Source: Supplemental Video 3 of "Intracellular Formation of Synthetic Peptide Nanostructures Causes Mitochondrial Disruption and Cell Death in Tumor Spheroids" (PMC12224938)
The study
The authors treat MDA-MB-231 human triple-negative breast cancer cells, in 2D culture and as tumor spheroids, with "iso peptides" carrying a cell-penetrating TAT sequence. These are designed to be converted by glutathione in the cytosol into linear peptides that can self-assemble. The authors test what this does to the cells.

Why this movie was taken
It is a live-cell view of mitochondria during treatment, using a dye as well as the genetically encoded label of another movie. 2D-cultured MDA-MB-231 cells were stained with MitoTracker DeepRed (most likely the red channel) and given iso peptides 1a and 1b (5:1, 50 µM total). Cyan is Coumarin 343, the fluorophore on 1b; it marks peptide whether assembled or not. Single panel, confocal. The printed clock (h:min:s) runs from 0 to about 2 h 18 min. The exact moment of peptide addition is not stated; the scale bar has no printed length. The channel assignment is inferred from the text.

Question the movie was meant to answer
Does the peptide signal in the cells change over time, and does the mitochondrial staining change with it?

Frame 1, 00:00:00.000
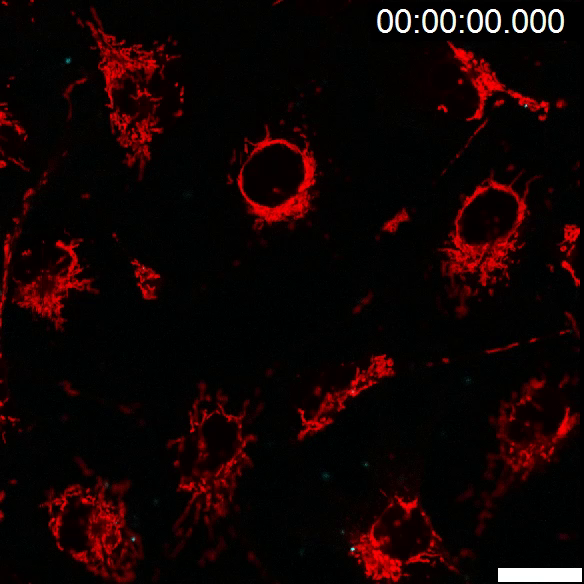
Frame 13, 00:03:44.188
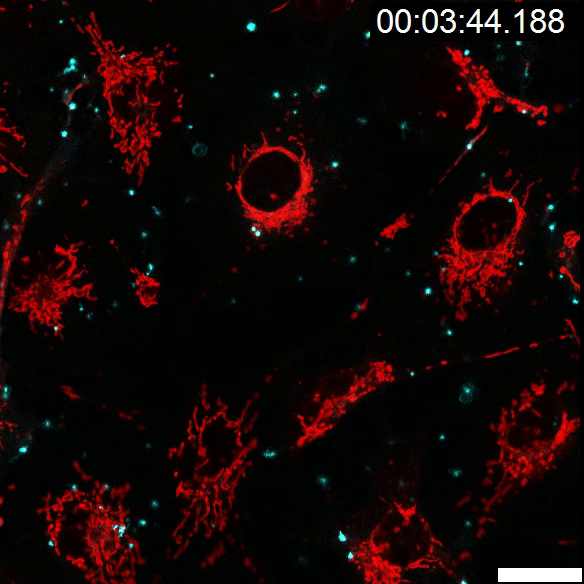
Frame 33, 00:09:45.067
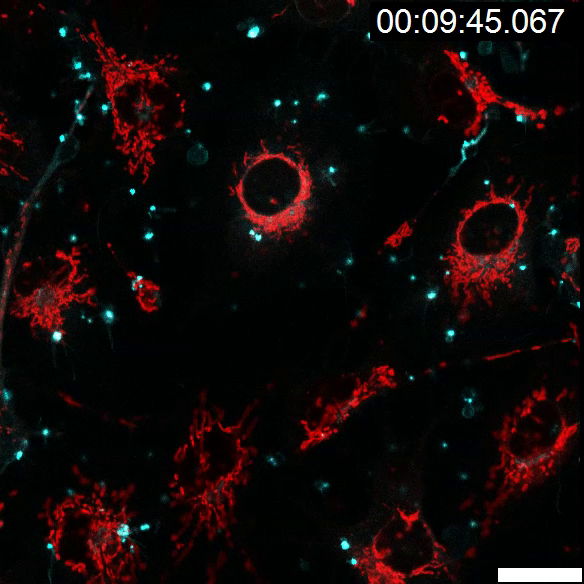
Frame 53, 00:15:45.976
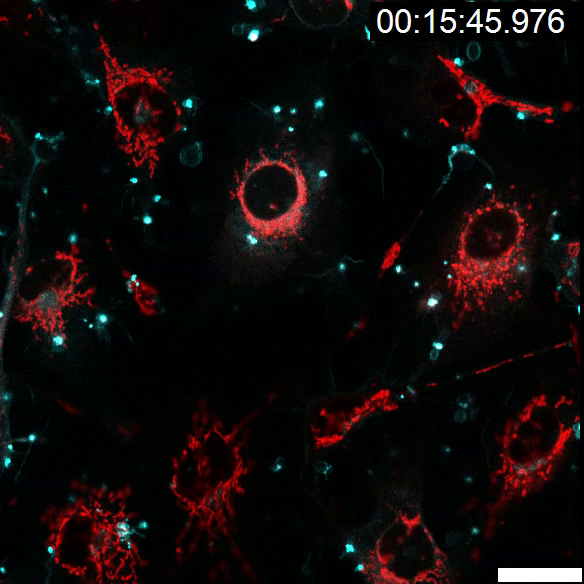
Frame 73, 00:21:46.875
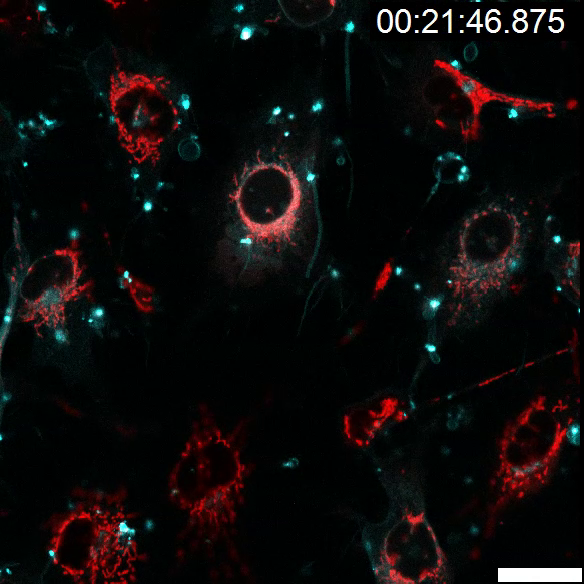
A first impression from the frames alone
A nucleus-free mitochondrial island keeps its dye, excludes peptide and travels steadily away while its probable parent cell dies. Seen: at the start a straight file of mitochondria joins the Y-shaped cell to a compact cluster with no visible nucleus. The upper part of this process fills with coumarin, kinks and becomes a bubble by about frame 66. The island compacts, stays MitoTracker-positive and shows almost no coumarin. It shifts in one direction throughout, faster early and slower late, toward the gap above the coumarin-poor cell. It dims but is still visible at the end, long after the Y-shaped cell lost most of its dye and rounded (frames 224-261). Inference: it may be a sealed cytoplasmic fragment, or a swelling on another cell's process. If it is a fragment of the Y-shaped cell, mitochondrial loss is decided per membrane compartment, and a piece that excludes peptide can outlive the cell body. The notes do not discuss this structure.

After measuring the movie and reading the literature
Mitochondrial bead drawn along a thread between cells
One small bead of mitochondria that takes up almost no peptide is drawn about 50 µm along a thin thread, away from a dying cell and towards low-peptide neighbours, so it is more likely part of a neighbour's shrinking tail than an independent surviving fragment.

The main claims cannot be tested in this movie: there is no DNA stain, membrane marker, z-stack, reversible potential dye or untreated control. What follows concerns one bead in one movie.

As peptide fills most of these cancer cells, their mitochondrial dye disappears. Between the cells hangs a thin thread carrying a bead of mitochondria, which the first reader took for a possible surviving piece of the Y-shaped cell. The bead is real. I tracked it at 185 of 185 time points over 172 px, roughly 50 µm on an inferred scale. Its peptide signal rises slightly, then stays near background, while the brightest cells fill.

Its survival is less striking than described. Its dye halves at 44 min, close to the Y cell's 39 min, and ends near 15%. Only after about 65 min does it clearly outlast the Y cell. Part of the loss is defocus. Four peptide-poorer cell regions keep 36-67%, although one of them has as much cyan as a cell that lost everything, so peptide load alone does not sort the cells.

The thread does not end at the bead. A second mitochondrial patch runs ahead of it, towards a dim, peptide-poor cell that is rounding up. Bubble, bead and patch, three of three, move faster around 45-50 min and slow afterwards. In four of six time windows the strongest red signal around the bead points to the lower left, near the dim cell's direction. I therefore favour a process being pulled in from the lower left.

Several measurements limit this. Early heading fits the elongated cell better, later heading fits the bottom-left cell as well, and distance to the elongated cell falls as much. Bead and patch speeds correlate at only 0.33, and the bead is initially over twice as fast. Which cell owns the process is thus about even odds for the dim cell. I also dropped an idea of my own, that the thread snapped above the bead: once tracked properly, the bubble sped up too.

The source text read and figures opened do not mention the bead; its lifetime crop misses it. Of three other movies, none shows a travelling bead; Video 2 and Fig. S26 show scraps left behind. The nearest known result is the blebbisome, a nucleus-free body with mitochondria, linked by a nanotube during retraction in this same cell line. What remains new is narrow: one bead stayed peptide-poor beside a peptide-filled bubble on the same apparent thread. Independent survival of a piece of the Y cell is not supported, though not excluded.

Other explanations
1. Sealed nucleus-free piece of the Y cell surviving independently: about 0.10. For: initial file towards the Y cell; little coumarin; more residual dye than the Y cell after 65 min. Against: a mitochondrial patch continues beyond it on the far side; dye half-times are 44 and 39 min; it moves together with other points on a thread.
2. Tail or bridge belonging to the elongated or bottom-left cell: about 0.2. For: heading fits them in several intervals. Against: the leading patch and spots point to the dim cell.
3. Piece cut off from every cell late on, like a blebbisome: about 0.15. For: little is seen on either side after 80 min. Against: motion continues in the same general direction; a thread out of plane would look the same.
4. Small nucleated cell mostly out of plane: about 0.05. For: single plane, no DNA stain. Against: about 6x3.5 µm, spindle-shaped, on a thread.
5. Drift or display artefact for the motion: under 0.02, since neighbours stay put. Focus does contribute to the dimming.

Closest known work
PMC11906356 (passages opened), nearest: blebbisomes, nucleus-free bodies up to 20 µm with functional mitochondria, also from MDA-MB-231, formed in one retraction event with a nanotube that is later severed. Same: cell line, mitochondria-filled body on a thread, retraction. Differs: they are left behind and bleb; this one travels, shows no clear blebbing, is about 6 µm, and is not shown to be nucleus-free or severed.
PMC9786993 (passages opened): migrasomes on retraction fibres, which can carry damaged mitochondria. Same: swellings on fibres. Differs: they adhere to the dish behind the cell.
PMC12224938 (source, opened): dye change associated with high peptide; no processes discussed.
PMC10799373 (only the search opening seen): 2-6 µm mitochondria-containing vesicles from dividing melanoma cells; different origin.
Left as new: only that one such bead stayed peptide-poor next to a peptide-filled bubble on the same apparent thread.

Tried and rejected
- Snap-and-recoil above the bead: rejected after the bubble was tracked properly (bubble template match 0.87-0.99 in the sampled points from 21.8 min; 0.43 at 17 min, not used).
- First bubble track jumped to debris.
- A clean rule that low peptide means kept dye: of 9 cell boxes, 5 lost essentially all red and 4 kept 36-67%; 3 of those 4 stayed at cyan 8 or less, but the bottom-left cell kept 45% at cyan 26, like the left cell (25) that lost all. The Y cell fell to 4% at only about 10. Boxes include background and debris.
- Lifetime of the bead in Video 4: outside the crop.
- Red-to-cyan bleed-through fit: unusable.
- Phase correlation for drift: inconsistent.
- Thread search at 22-37 min: captured by a bright neighbour.
- Searches on tail-fragment motility and uneven TAT uptake found nothing closer.

